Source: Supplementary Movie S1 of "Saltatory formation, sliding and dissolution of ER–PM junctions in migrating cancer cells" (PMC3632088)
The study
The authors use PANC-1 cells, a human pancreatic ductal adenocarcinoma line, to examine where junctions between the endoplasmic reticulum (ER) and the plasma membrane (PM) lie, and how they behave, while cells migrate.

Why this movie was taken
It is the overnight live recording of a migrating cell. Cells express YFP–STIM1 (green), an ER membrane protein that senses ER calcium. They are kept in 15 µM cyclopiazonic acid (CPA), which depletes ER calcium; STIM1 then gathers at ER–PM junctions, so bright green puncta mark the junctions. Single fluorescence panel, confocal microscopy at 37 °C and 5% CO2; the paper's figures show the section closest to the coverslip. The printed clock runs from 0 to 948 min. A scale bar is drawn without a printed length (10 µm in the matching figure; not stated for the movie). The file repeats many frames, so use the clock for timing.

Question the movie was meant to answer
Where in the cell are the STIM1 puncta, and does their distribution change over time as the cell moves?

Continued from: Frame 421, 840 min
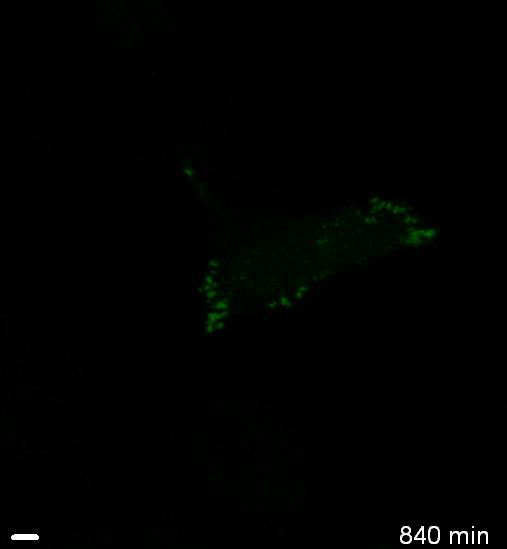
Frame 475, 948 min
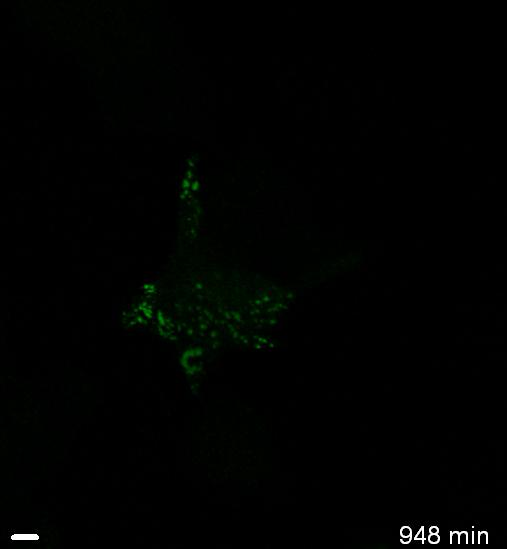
The cell gives up its right lobe and shifts its mass toward the lower left. The lobe's tip holds almost still while its neck thins to a strand, and its clusters persist until 940 min. They fade just as the tip lets go at 942–944 min; by 948 min it has withdrawn about two and a half scale-bar lengths, leaving faint diffuse STIM1 without puncta. Here adhesion failure, if that is the cause, and junction loss nearly coincide.

Meanwhile, the lower-left corner narrows into a pointed extension, and a new left lobe opens by 912 min with puncta already inside. A row of clusters along the lower margin, clearest at 912–916 min, breaks into many puncta and streaks across the ventral body as that margin spreads, so a rimmed margin can loosen again. The lower cluster curls into an arc, as an earlier one did transiently.

I likened the upper-left extension to a tail near release, but it stays attached, thickens and regains large puncta. Over this interval junctions are continually remodelled, favouring active margins and persistent corners rather than one fixed front.

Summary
CPA blocks SERCA, so ER calcium stays low and YFP–STIM1 remains clustered wherever ER meets plasma membrane. STIM1 is already punctate at 0 min. The cell first advances apex-first into open space while its rear extensions and their puncta withdraw (0–172 min). From about 180 min it repeatedly repolarises: it turns toward its right flank, respreads, moves leftward until its lower-right tail recoils (280–288 min), advances apex-first again (332 min), then moves rightward (348–468 min). It holds a four-cornered shape (500 min) and shifts toward the lower left (948 min). The clock runs on to 1088 min: the cell spreads a broad left margin lined by a nearly continuous row of junctions (about 976–1048 min), its right tail fades and withdraws, and it elongates between two ends. Newly covered ground carries diffuse STIM1 first and reaches its usual punctum density about 12–16 min later, so ER probably arrives before junctions form, although outlining the cell by this signal favours that order. Tails thin with tips nearly fixed, then withdraw rapidly, as expected of contraction against failing adhesions. Their puncta may disappear before (352–364 min), during (940–944 min) or just after (282–288 min) withdrawal. Actin, myosin and adhesions are unlabelled, so these forces are inferred.

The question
The distribution clearly changes, and margins matter more than a fixed front. Over the movie, puncta cover about 14% of the half-scale-bar strip behind margins that have just advanced and 17% behind stationary ones, but only 7% behind retreating ones and 7% of the interior. A front bias is strong early (20–84 min: 16% of the front third, 6% of the rear), absent during the fastest early advance (84–172 min: 13% and 14%) and modest later. Peripheral enrichment is nearly absent from 60 to 240 min, when many puncta lie beneath the body, and strongest around 1000 min. An exclusive front bias is not supported: tails carry dense puncta until release (280, 484 min). In fixed PANC-1 cells STIM1 junctions do gather just behind the leading edge (PMC4785603). One cell, one focal plane, brightness flicker shared with neighbours and constant CPA limit generality; junctions with full stores are not shown.

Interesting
1. Lobes first filled with puncta become rimmed (236–260, 348–420, 540–580, 968–1000 min): interior coverage falls from 12–17% to 2–4% while the rim changes little. This points to loss inside rather than wholesale sliding outward, though interior membrane lifting from the coverslip could contribute. The pattern is fairly certain, the mechanism is not. Photoconverting STIM1 in a filled lobe, in TIRF, would separate sliding from rebuilding.

2. Apical clusters move under half a scale-bar length while the front advances about two and a half (84–124 min), and clusters at corners become streaks. In other epithelial cancer cells ventral ER–PM contacts stay fixed to the substrate and anchor at focal adhesions shortly before these disassemble (PMC10917420), and STIM1/Orai1 entry near adhesions promotes disassembly (PMC7159923). Adhesions may hold these junctions too (moderately likely), and local calcium entry could help release tails (speculative). Paxillin and actin labels, myosin inhibition and Orai1 block would test this; a CPA-independent junction marker would show whether STIM1 leaves before the junction does.

3. Ring- or arc-shaped clusters recur, lasting minutes (292 min) to tens of minutes (456–472, 948 min). They could be ER around a membrane fold, vacuole or adhesion-free patch. The shape is clear, its cause unknown. A membrane dye with z-stacks, or correlative electron microscopy, would tell.

